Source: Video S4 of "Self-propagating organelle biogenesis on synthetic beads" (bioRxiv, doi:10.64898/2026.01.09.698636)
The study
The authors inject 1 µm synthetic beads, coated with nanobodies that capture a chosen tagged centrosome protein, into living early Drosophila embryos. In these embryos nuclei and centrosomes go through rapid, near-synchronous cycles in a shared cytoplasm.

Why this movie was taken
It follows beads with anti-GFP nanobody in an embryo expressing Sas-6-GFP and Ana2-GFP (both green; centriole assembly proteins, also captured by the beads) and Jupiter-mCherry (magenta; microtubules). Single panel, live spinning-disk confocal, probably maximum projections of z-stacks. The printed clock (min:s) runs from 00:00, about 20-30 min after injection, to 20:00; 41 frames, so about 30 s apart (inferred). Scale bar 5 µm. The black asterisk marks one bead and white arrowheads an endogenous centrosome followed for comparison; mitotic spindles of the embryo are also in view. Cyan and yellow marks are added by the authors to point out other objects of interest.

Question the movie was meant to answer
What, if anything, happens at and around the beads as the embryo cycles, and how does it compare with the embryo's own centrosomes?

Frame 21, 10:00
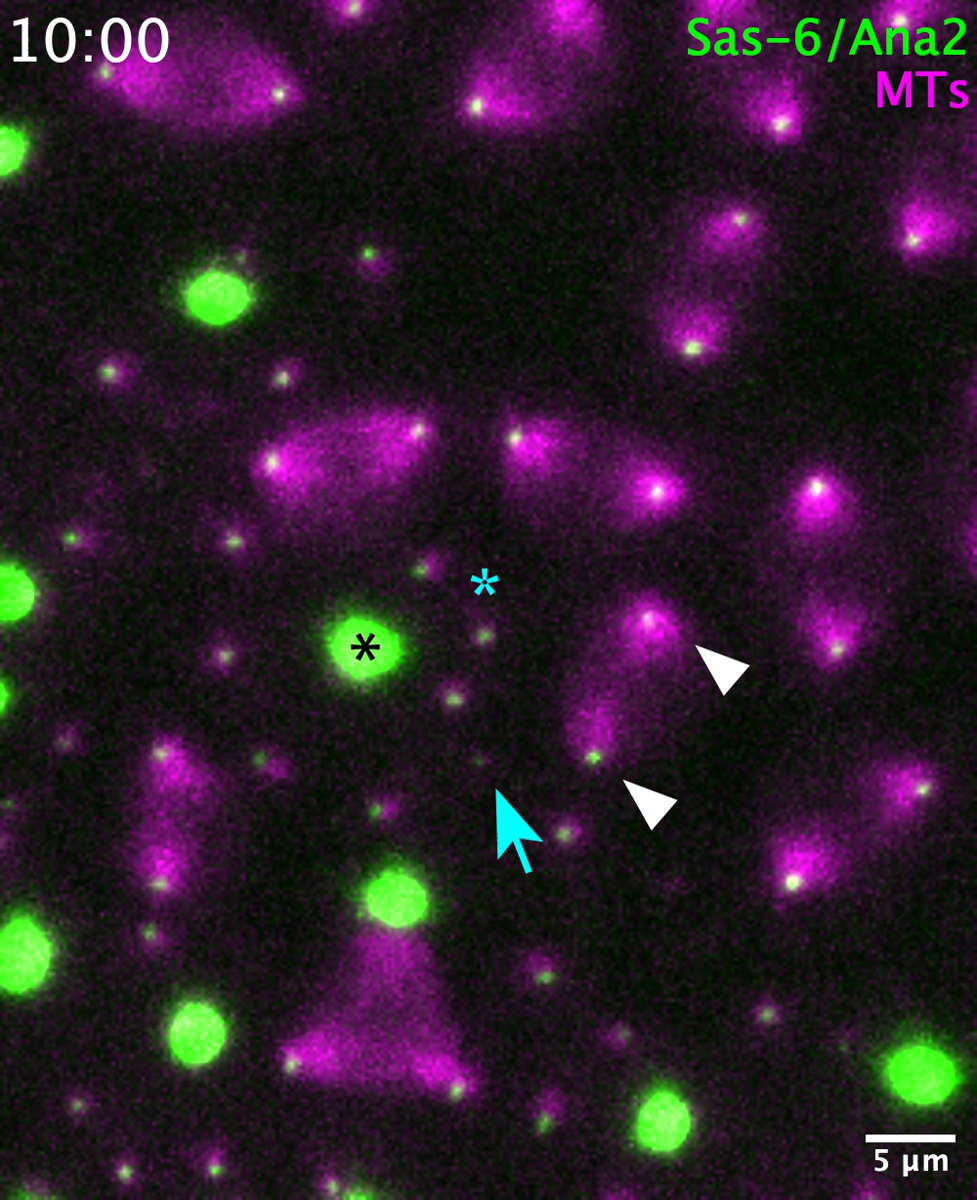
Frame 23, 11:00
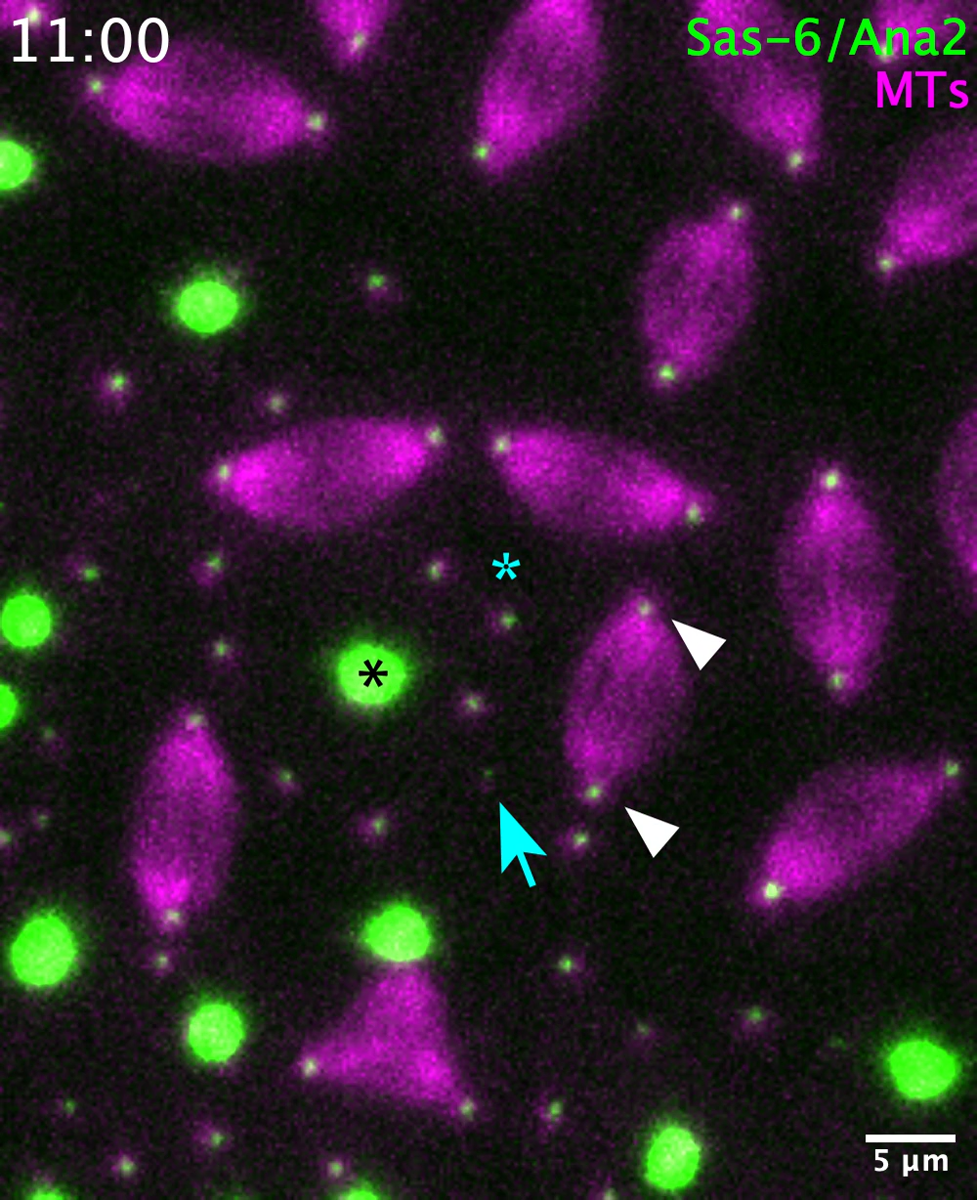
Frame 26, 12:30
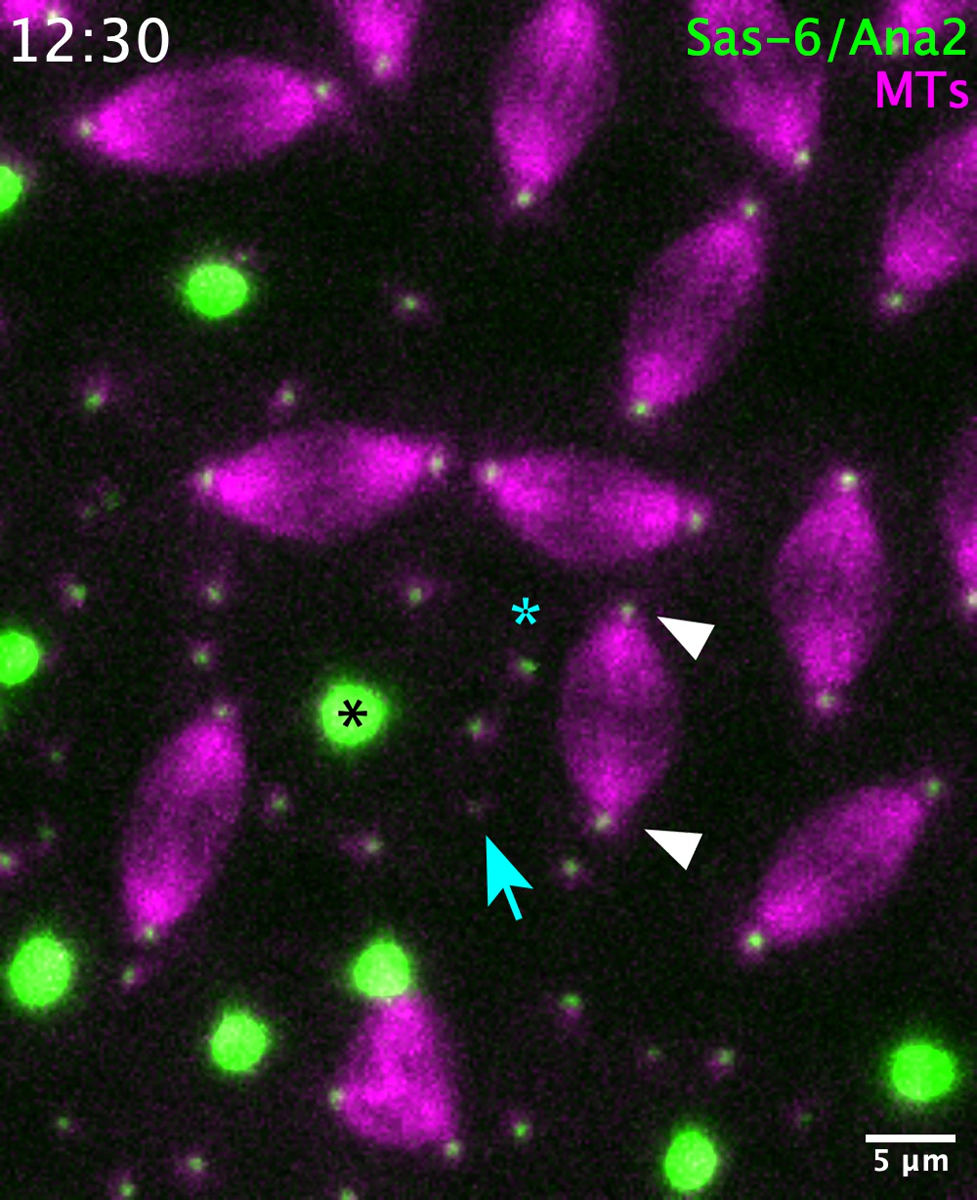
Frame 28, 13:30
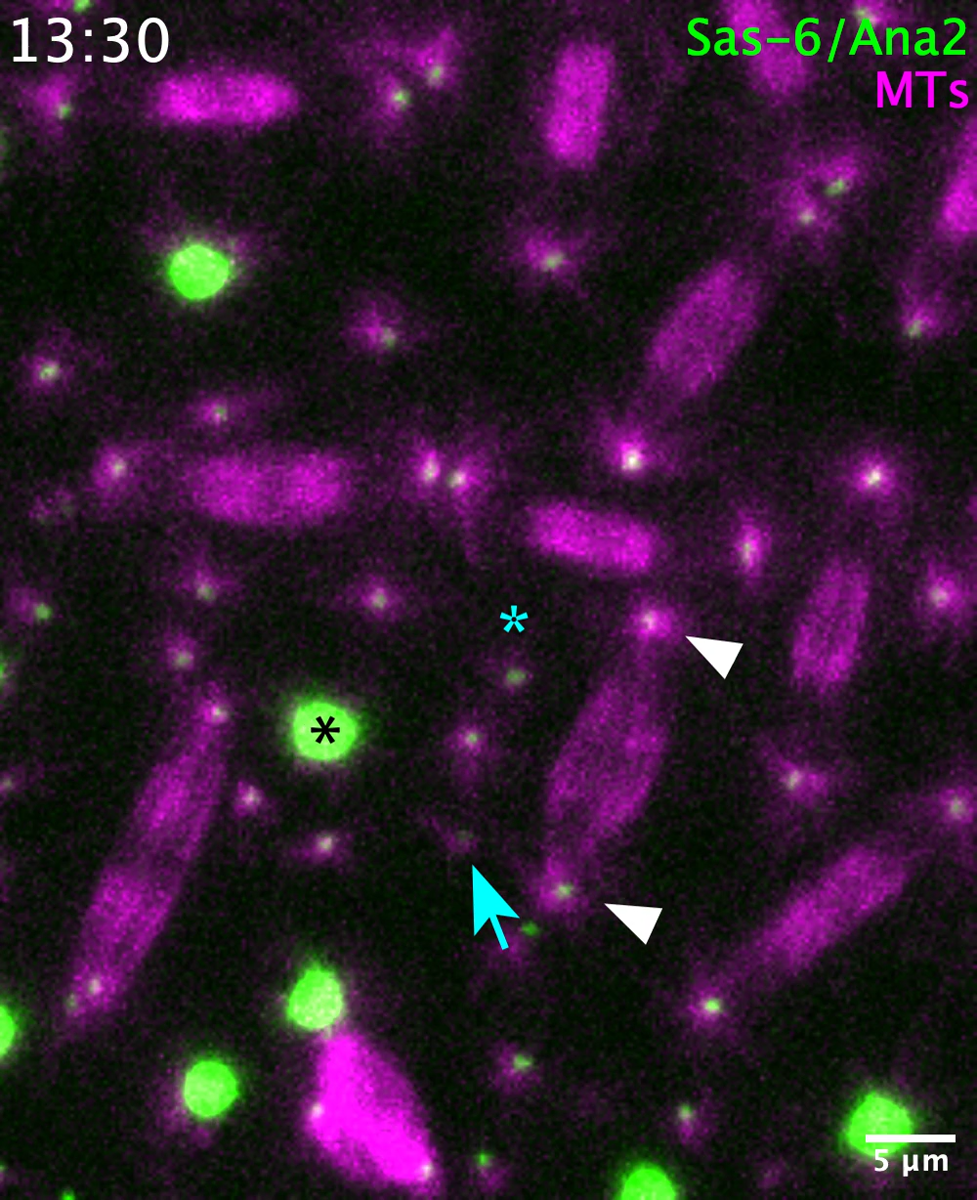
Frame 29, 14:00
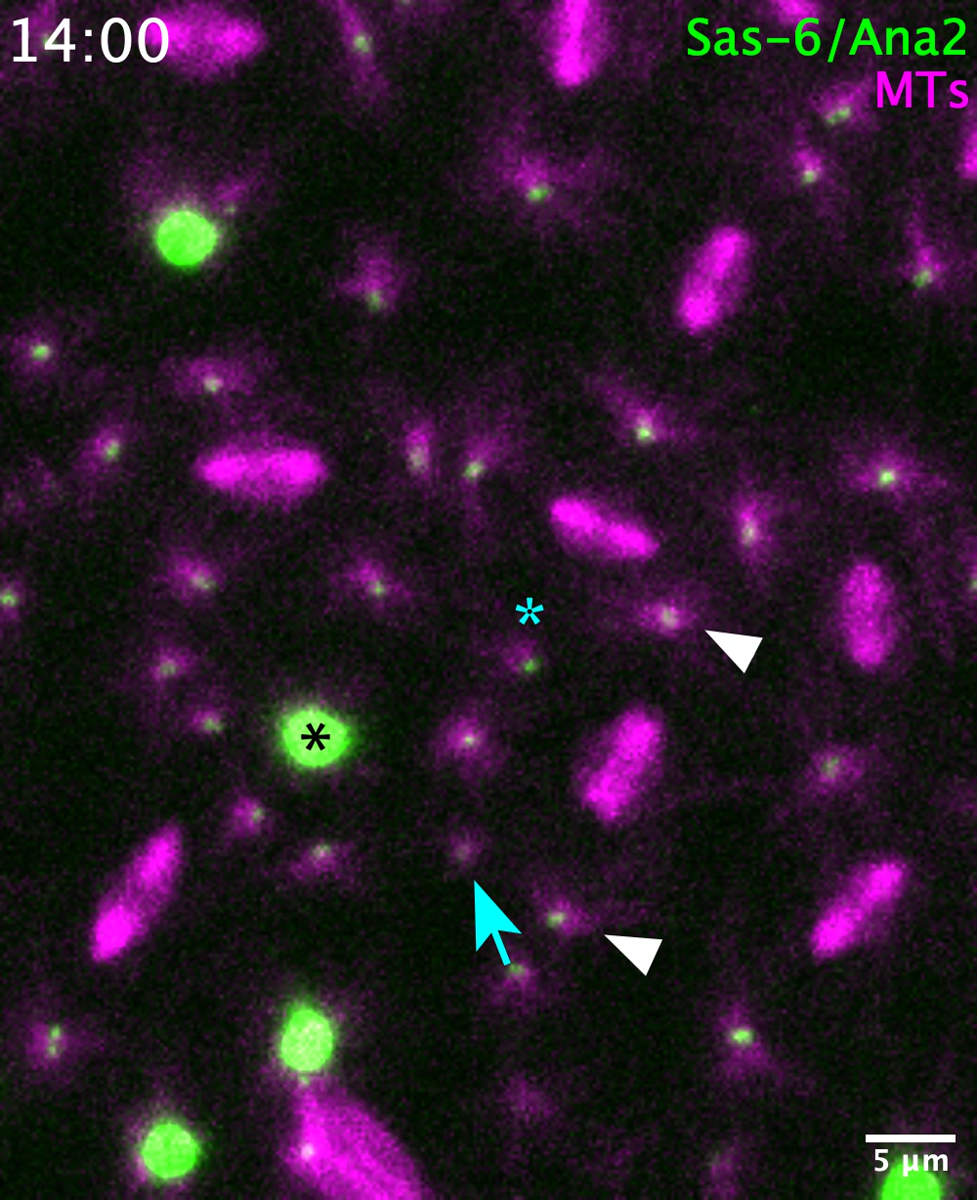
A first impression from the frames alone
A bead-derived focus rides with a spindle pole and may join it at anaphase, giving a false centriole doublet. Seen: a dotted focus that left the lower-left bead during interphase stays about 2-3 µm beyond this pole from 10:00 to 13:00. It keeps with the pole as the spindle elongates, and the gap shrinks to roughly 1.5 µm at 13:30. At 14:00-14:30 two dots about 1 µm apart share one aster there. The notes read that doublet as the centrosome's own centrioles separating. By continuity it could be the endogenous centrosome plus the bead-derived focus. Inference: a focus with little Jupiter of its own can still be held and drawn in by the pole's astral microtubules, so weak nucleation does not prevent mechanical coupling. If so, one daughter nucleus may inherit an extra organiser.

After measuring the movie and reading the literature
A bead-born particle briefly mimics a centriole pair
At one spindle pole in one fly embryo, a particle shed by a synthetic bead came within about 1 µm of the pole as the nucleus finished dividing, so the two dots looked like one centrosome splitting, and they probably moved apart again afterwards.

Three tests this finding needs could not be run on a 30 s maximum projection: 3D tracking, marking of bead-derived dots, and motor perturbation. Cause is therefore untested, and the count is one pole of 21 in one embryo.

The observation holds. In these embryos beads that capture Sas-6 and Ana2 shed small centrosome-like particles. One is born at the lower-left bead as a microtubule focus at frames 13-16 and has a green dot by frames 19-20. It and the spindle pole are followed as two dots to 14:30. Their projected distance falls from 5.46 µm at 09:00 to 1.81 µm at 11:30, varies between 1.9 and 2.7 µm to 13:00, and reaches 1.03 µm at 14:00. Most closing precedes anaphase. By continuity the 14:00 doublet is pole plus particle, not one centrosome splitting. Timing alone would not show this, since one other pair is already 0.70 µm apart then.

Joining is doubtful. Two microtubule foci next separate, to 4.7 µm at 16:00 and 5.7 µm at 16:30. The upper has two parting dots and the lower one, which becomes two by 20:00. That resembles the four-dot refutation, though late. The link is imperfect: the pair is at the image edge at frames 30-31, green fades at 32-33, and the lower focus is brighter in microtubules than expected of so weak a particle. It may be another particle.

Whether the pole holds the particle is open. For coupling: from 11:30 to 13:30 the particle leaves its bead (5.21 to 9.14 µm) yet stays by the pole, it keeps within about 1 µm of the turning axis, and a microtubule tail reaches it. Against: earlier it kept its distance from the bead while the pole approached both; free particles moved as far; close pairs showed no extra co-movement (r = 0.12, n = 12 steps, 3 pairs). That last test has no positive control and ends at 13:00. A second particle, at the arrowhead pole, came to 2.4 µm and left to 7.2 µm, so 2 of 2 followed pairs end apart. No such doublet was seen in 4 other movies, sampled coarsely.

The paper reports particles interacting with spindles and forming poles. Its Figure 3B shows this particle unmarked. Free asters beside or joined to spindles are known in D. ananassae. What remains is a caution: in projections a particle beside a pole can be mistaken for centriole separation.

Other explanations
1. Reversible coupling: the pole's astral microtubules hold the particle (about 20% as main cause of the proximity; overlaps with the favoured outcome, since it says nothing about fusion). For: on-axis position, tail at 13:00-13:30, travel away from the bead with the pole. Against, weakly: flow-corrected 30 s steps of pairs nearer than 3.5 µm correlate at r = 0.12 (n = 12 steps from 3 pairs), versus 0.55 (n = 7), 0.31 (24), 0.25 (36) for pairs 3.5-8 µm apart. 2. The lower focus after 15:30 is another particle (about 20%): image edge, brightness mismatch; then the fate of this particle is unknown. 3. Lasting fusion or inheritance by one daughter nucleus (about 8%): needs the link at frames 30-33 to be wrong. 4. The 14:00 doublet is the pole's own pair and the particle was lost (about 6%): against, continuous two-dot tracks; timing does not exclude it, as another pair at 14:00 is already 0.70 µm apart. 5. Overlap in depth: 1 µm is a lower bound, so real contact is not shown.

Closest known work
Source preprint (opened): particles and beads interact with spindles and form poles; here the particle sits behind an existing pole and makes no third pole. PMC9910410 (opened in passages): in parthenogenetic D. ananassae, free asters neighbour or join spindles and extra organisers accompany tripolar figures; same class of event with natural organisers, and no brief doublet followed over time in the passages read. What is left as new is only the time course of one such approach and the warning that it mimics centriole separation. Openings only, not opened: PMC1885955 (DSas-6 overexpression makes extra centrioles in Drosophila embryos), PMC10911390 (aster mechanics in Drosophila explants), PMC4802056 (HSET and centrosome clustering in cancer).

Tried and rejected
Net displacement as proof of capture: from 11:00 to 13:00 this particle moved (-45,+23) px and the pole (-39,+40), but free particles moved as far, for example (-44,+25) and (-45,+55). Step correlation: inconclusive; no positive control, 12 steps from 3 pairs, ends at 13:00. Dating centriole separation by dot elongation: not usable; among 32 dots measured at 14:00 there are three close pairs, namely this one, a 0.70 µm pair near the printed label, and a 1.05 µm pair contaminated by an arrow mark. Automatic linking failed for over half the dots from 13:30 (22 of 51 linked at frame 27 to 28), so frames 28-36 rest on manual and peak-based linking. Poles and dots of the second pair were also linked by hand. Video S3 was opened but not examined.

